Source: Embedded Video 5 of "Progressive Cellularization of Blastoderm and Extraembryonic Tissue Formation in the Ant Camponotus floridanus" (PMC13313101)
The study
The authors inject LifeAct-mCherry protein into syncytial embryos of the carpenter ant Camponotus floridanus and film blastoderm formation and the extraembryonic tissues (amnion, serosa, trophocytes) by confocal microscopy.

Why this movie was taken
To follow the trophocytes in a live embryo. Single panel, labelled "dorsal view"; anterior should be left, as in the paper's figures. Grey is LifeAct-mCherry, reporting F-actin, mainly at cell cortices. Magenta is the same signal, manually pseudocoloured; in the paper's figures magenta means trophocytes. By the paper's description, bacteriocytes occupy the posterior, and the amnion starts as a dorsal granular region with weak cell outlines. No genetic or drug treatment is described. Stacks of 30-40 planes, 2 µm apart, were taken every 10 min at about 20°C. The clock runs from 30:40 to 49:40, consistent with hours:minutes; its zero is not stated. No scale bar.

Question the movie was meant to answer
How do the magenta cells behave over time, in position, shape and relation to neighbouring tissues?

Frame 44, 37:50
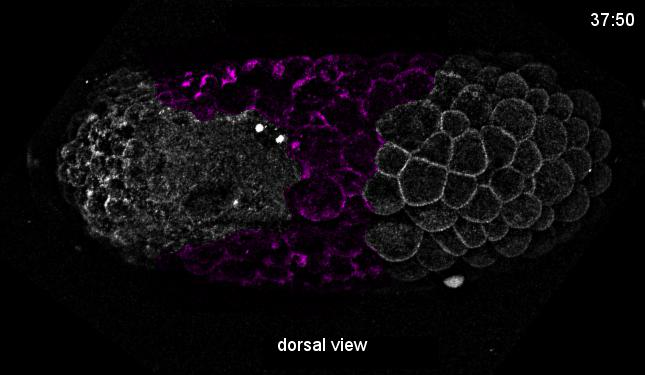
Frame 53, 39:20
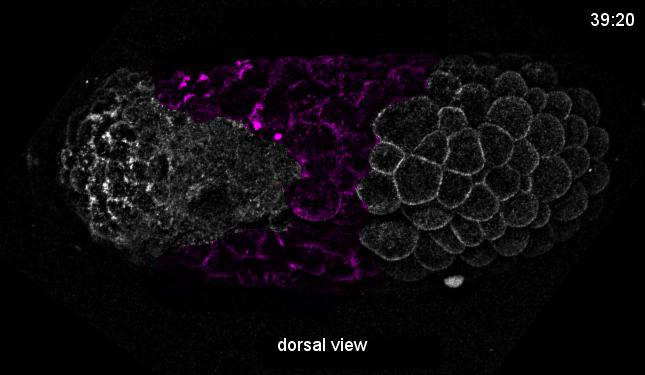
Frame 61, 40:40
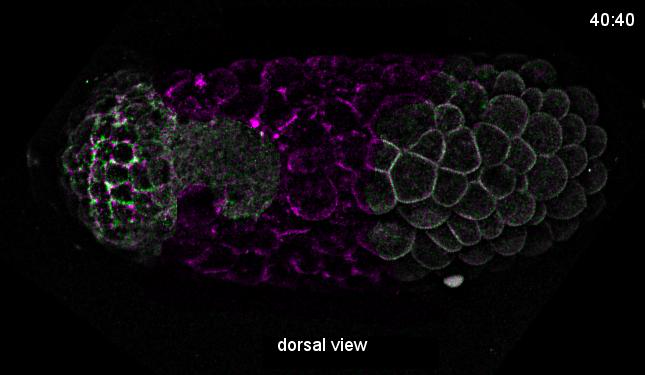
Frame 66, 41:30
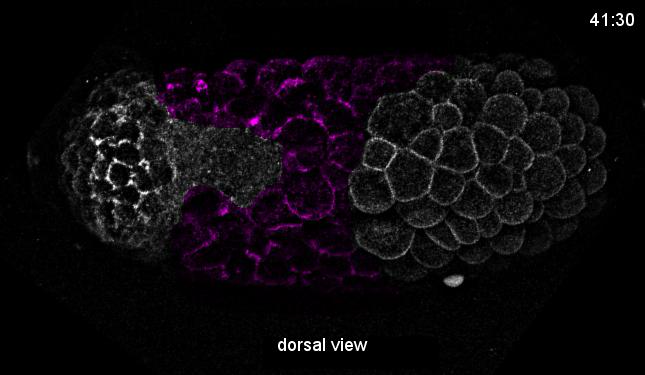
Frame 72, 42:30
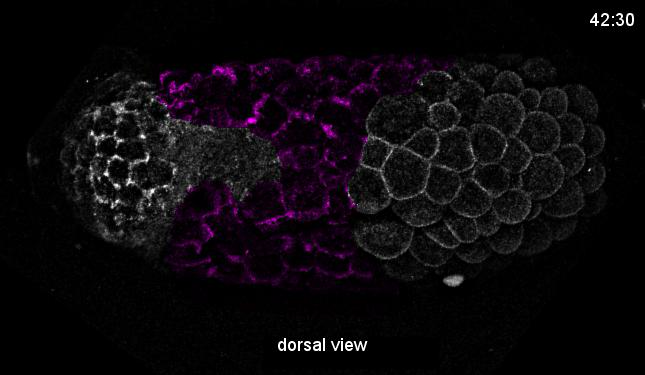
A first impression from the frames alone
A fault line for tissue shear seems to cross two cell types, trophocytes and bacteriocytes. Seen: the midline front bacteriocytes and large bridge trophocyte move headward by about one large cell's diameter, while the front bacteriocyte on the shorter arm's flank moves much less. The crease lies between these moving and lagging regions. Narrow crescent-shaped bacteriocytes with oblique actin edges lie along the backward continuation of the same line, clearest near 41:30-43:30. A bright object outside the embryo on that flank hardly moves, which argues against stage drift. Inference: the surface may move as two blocks slipping along one line that ignores the trophocyte-bacteriocyte boundary, so the drive or the resistance is probably larger than either tissue. The background describes no such line.

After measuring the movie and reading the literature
Lengthwise groove seen; sliding fault not supported
A dark lengthwise groove does form on the back of this one ant embryo, but the bacteria-carrying cells on its two sides do not slip past each other in a jump: their headward movement fades gradually from midline to flank, while the nutritive cells in front of them could not be tested well.

As the trophocytes of this ant embryo close over its back, the first reader saw a crease on one flank and proposed that the surface slides as two blocks along it, through trophocytes and bacteriocytes alike. First, what could not be tested: there is no second dorsal embryo, no depth data and no view of the egg envelope, and the trophocytes change too fast for firm tracking. In frames 36-78 seven trophocyte points even show a 9-pixel drop at the crease, though frames 78-115 do not repeat it.

The raw observation is mostly right. Midline cells travel headward by about one large cell, the front flank bacteriocyte by half that, and an outside object hardly at all. The crescent-shaped cells, however, are present from the first frame.

In the bacteriocytes, where tracking is good, there is no fault. Headward motion falls by about 3-4 pixels per 16-pixel strip, straight through the crease. A synthetic 10-pixel step put through the same tracker stayed a step; the real data sloped over nearly 90 pixels. Among 21 cell tracks a smooth model predicted slightly better than a step, and the fitted step was 0.4 +/- 2.7 pixels. Small steps remain possible.

The paper's three-view movie contains the same embryo for 23 more hours. The crease there becomes a nearly straight slit across several tissues; late on, 25 of 38 sampled columns fit one line. Between frames 216 and 294, 6 of 6 tracked flank cells came nearer the line, 2 reached it, none clearly crossed, and one cell that began on it ended 12 pixels to its dorsal side. That argues against a boundary tied to fixed cells. But the line fit is weak in this period (11-14 of 38 columns), and from 294 to 336 the line shifted about 8 pixels along with several flank cells while the object moved 1-2. I therefore put an envelope or mounting crease at about 50% and a tissue furrow at 35%.

The gradient may reflect circulation of the contents: in the ventral movie trophocytes go tailward in 8 of 9 and then 9 of 9 strips, but the germline capsule at first hardly moves, so this is not a rigid rotation. Cause is untested.

The paper reports midline convergence of trophocytes; its text and Figures 1-4 do not mark the line. Supplement images were not viewed. Searches found no match. Verdict: crease and gradient seen in one embryo, fault not supported, low interest.

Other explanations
1. Two-block fault across both tissues (first reader): about 8%. For: real speed difference; a 9-px drop at the crease among 7 trophocyte points in frames 36-78. Against: no step in bacteriocytes, shear higher between flank cells than across the crease, trophocyte drop not repeated in frames 78-115, crescents predate the movement.
2. Tissue furrow (groove identity): about 35%. For: 6 of 6 flank cells approached it by frame 294, 2 stopped at it, none crossed; it deepens and at 294-336 shifts with flank cells. Against: straight across different tissues, one side only, none seen in the fixed dorsal embryos of Figure 3 (not searched quantitatively).
3. Envelope crease or mounting (groove identity): about 50%. For: straightness, slow movement up to frame 294, C1 and F3 moving relative to it. Against: line moves more than the outside object after 294; envelope itself never seen.
4. Optical shadow or projection effect: about 10%. For: dark and slow. Against: cell rims dip toward it, it appears progressively.
5. Bulk circulation or pitch of the contents as the cause of the gradient: plausible, untested. For: ventral trophocytes go tailward, in 8 of 9 strips then 9 of 9. Against: germline capsule hardly moves in the first interval (-1.5 to +6 px), so a rigid rotation fails; probably a different embryo; whole-pixel tracking.
6. Stage drift: excluded.

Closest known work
Only paper opened: PMC13313101, the source. Same: midline trophocytes converge headward, same embryo on film. Left over: the groove and the graded bacteriocyte motion, neither described in the text read. 
From search abstracts only, not opened: PMC7645651 (Tribolium serosa with solid-like and fluid-like regions; about epiboly and cell intercalation, not a lengthwise line); PMC6231767 (Megaselia serosa held back by yolk coupling; different tissue); PMC3009655 (C. floridanus bacteriocytes during holometabolous development; no blastoderm mechanics in the abstract). Five searches found no match, in openly licensed titles and abstracts only; this does not establish novelty.

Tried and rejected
Outside-object centroid first used the wrong box; replaced by template tracking. The straight-line detector is weak during most of the main movie: dorsal scores 0.14 and 0.23 at frames 201 and 241, found away from the crease in the second case, no better than the ventral maximum of 0.26; it separates later (0.30 at 301, 0.60-0.86 at 361-435, against at most 0.15 in the ventral panel at the same frames). Groove onset is therefore not dated. Mirror-image search: no line. Track U2 was left out of the model because it drifted onto a gap; it read -21.8 px, against slowing on the far flank, while U1, U3 and B4 read -16.0, -12.8, -15.7. Late tracks of F9, F8, F4 have low correlation (0.64-0.71). Only a 10-px synthetic step was tested.

